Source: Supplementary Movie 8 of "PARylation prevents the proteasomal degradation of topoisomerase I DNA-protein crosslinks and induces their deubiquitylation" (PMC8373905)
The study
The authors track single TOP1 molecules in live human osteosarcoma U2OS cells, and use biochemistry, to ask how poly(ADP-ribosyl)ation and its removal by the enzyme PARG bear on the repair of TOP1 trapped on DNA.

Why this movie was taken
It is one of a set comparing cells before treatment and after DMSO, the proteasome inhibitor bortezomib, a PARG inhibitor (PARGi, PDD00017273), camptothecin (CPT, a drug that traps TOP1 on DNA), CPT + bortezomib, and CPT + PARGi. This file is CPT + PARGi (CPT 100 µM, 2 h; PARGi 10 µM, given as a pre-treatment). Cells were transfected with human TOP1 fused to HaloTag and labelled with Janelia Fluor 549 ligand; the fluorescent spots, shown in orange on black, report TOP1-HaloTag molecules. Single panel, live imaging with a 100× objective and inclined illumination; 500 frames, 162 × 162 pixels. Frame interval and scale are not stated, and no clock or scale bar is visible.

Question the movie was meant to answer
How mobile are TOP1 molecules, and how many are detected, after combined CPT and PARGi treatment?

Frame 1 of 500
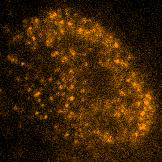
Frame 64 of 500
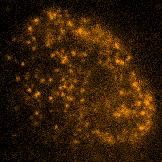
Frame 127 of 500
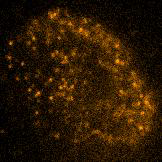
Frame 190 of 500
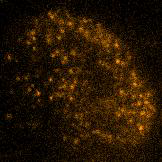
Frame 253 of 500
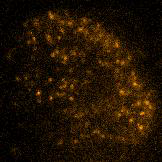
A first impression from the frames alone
TOP1 sites are lost in two phases, and the slow phase is close to the fading of the haze. Seen: the notes' counts give 95 sites at the start, 64 after 60 frames, 43 after 250 and 24 at the end. Calculated from these, loss is about 0.0066 per frame over the first 60 frames, then about 0.0021 and 0.0023 per frame. One exponential at the early rate would leave about 19% at frame 250, but 45% remain. The haze inside the dense margin falls by about a fifth by frame 127, or roughly 0.0018 per frame. Inference: a less stable class of spots may leave early, while the remaining TOP1 hardly leaves DNA during the movie and mostly disappears by bleaching. The early class could be non-covalent or reversible complexes, but also false detections, overlapping spots or a less stable dye state. Camptothecin alone (36 to 20 to 15) shows a similar bend, so it need not depend on PARG inhibition.

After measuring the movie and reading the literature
Two-phase TOP1 loss is a counting artefact
In this ten-second film of one nucleus, TOP1 spots disappear at a nearly steady rate similar to the fading of the background glow, and the apparent early burst of loss can be produced by how spots are picked and by dye blinking, so it does not show TOP1 leaving DNA.

Camptothecin traps TOP1 on DNA, so spots in this nucleus should stay put until the protein leaves or its dye dies. The first reader saw fast loss, then slow, and suggested that a less stable class leaves early. In this one nucleus the slow loss is real; a distinct fast phase is not established.

What cannot be tested here comes first: there is no histone control, dark-interval series or inactive TOP1. The cause of the steady loss is inference.

A sister movie's clock (0.02 s per frame) and the review file ('10 second films') put the film at about 10 s and the 'early phase' at about 1 s. There is no splice and almost no drift.

Picking spots in one frame at a fixed brightness and re-scoring them gives the reader's curve: 67% at lag 60, 48% at 245. But 78% is reached after ONE frame, and the drop recurs at 5 of 5 starting points. A class that leaves early cannot be lost again each time. Synthetic movies with a single rate give 63% and 43%. That the reader counted this way is inferred.

With 125 averaged sites and losses lasting 15 frames, one exponential beats two in 8 of 8 settings. Final loss is 2.4, 2.3, 1.4, 2.2 per 1000 frames across the film; first loss is 4.1, 3.9, 2.4, 2.4. Part of the gap is spots that return: 7 of 27 early losses, against 3 of 120 controls. One rate plus blinking reproduces both numbers, at the start and at frame 250, though I chose the blink rates.

Against this reading: one rate without blinking is too slow for early first loss (1.1-3.4); a 10% fast class also fits first loss at the start (3.0-4.4), though not at frame 250. At the lowest threshold the early/late ratio is 1.71 (1.09-2.62). In CPT alone, 54 sites, early loss falls on restart (6.6 to 2.7, difference -0.02 to 8.36). So a small fast class is unlikely, not excluded.

The haze bends too: 3.8, 2.1, 1.3 per 1000, so similarity to haze is right in direction, but haze may itself be TOP1. Of 57 end sites, 44 were bright at the start, against 27 of 297 controls: most late spots were static for 10 s.

The paper has no survival or bleaching analysis. The nearest paper, PMC5446243, already treats slow loss against H2B bleaching and the fast part as contaminated by localization error. Nothing biological is left as new.

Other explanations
1. Short-lived TOP1 class leaves early. For: first-loss ratio about 1.5; 10% fast sites (0.03/frame) give early first loss 3.0-4.4, which includes the measured 4.06, and 25% at 0.015/frame gives 3.2-3.9. Against: a depleted class should not return at frame 250, where simulations give 0.5-1.7 but 3.71 is measured; their final loss, 2.6-3.8 (10%) and 2.7-3.3 (25% at 0.015), sits at or above the measured 2.43; 25% at 0.03 gives 3.6-6.0 and is excluded. About 6%.
2. Transient rebinding TOP1 at steady state: would recur at each start and could explain the returns. Not separated from blinking. About 10% as a contributor.
3. Two bleaching states or uneven light: the haze bends as well. Could add to the residual; about 20% as contributor.
4. Two dyes per spot: traces with several steps; median loss step 12.2 early, 10.3 late; only 60% of 86 events fall below a quarter of the prior level. Contributor.
5. Faint false detections: dimmest third has highest early first loss, 5.7 against 3.5 and 3.1, but final loss is 2.55, 2.58, 2.16. Contributor.
6. Drift, splicing: rejected.

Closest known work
Nearest: PMC5446243 (opened), Halo-CTCF with JF549, inclined light. Same: double-exponential survival is routine, the H2B-Halo slow rate is taken as bleaching, and the fast component is said to be likely contaminated by localization errors. Differs: CTCF, 500 ms frames.
PMC7000831 (opened): bleaching adds to every off-rate and must be separated by time-lapse or H2B; fast rates can absorb noise in first points. Differs: method, CDX2.
PMC6271172 (opened): bi- and stretched-exponential bleaching in cells. Differs: lipid probes.
PMC8373905 (source, opened): no survival or bleaching analysis.
What is left as new: nothing biological. Seven title-and-abstract searches returned no other TOP1 live-cell residence-time study.

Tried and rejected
Thresholds 5-20; pick windows 1, 5, 20 frames; first and final loss; two-component and Weibull fits (0.85-1.02 in this movie); restart; time reversal; brightness terciles; haze by region; steps; returns. In CPT alone two-component fits were mostly not preferred; one setting gave a +1.3 BIC gain and one +20.5, the latter degenerate (2% of sites, rate 1,000,000) and ignored.

Does the method see fast loss? Yes: real mobile TOP1 in DMSO gave first-loss hazards of 25-31 per 1000 early (5-frame window), PARGi 20; simulated 25% fast sites raised final loss to 3.6-6.0. It does not resolve a 10% class. DMSO haze was not used (72% black pixels).

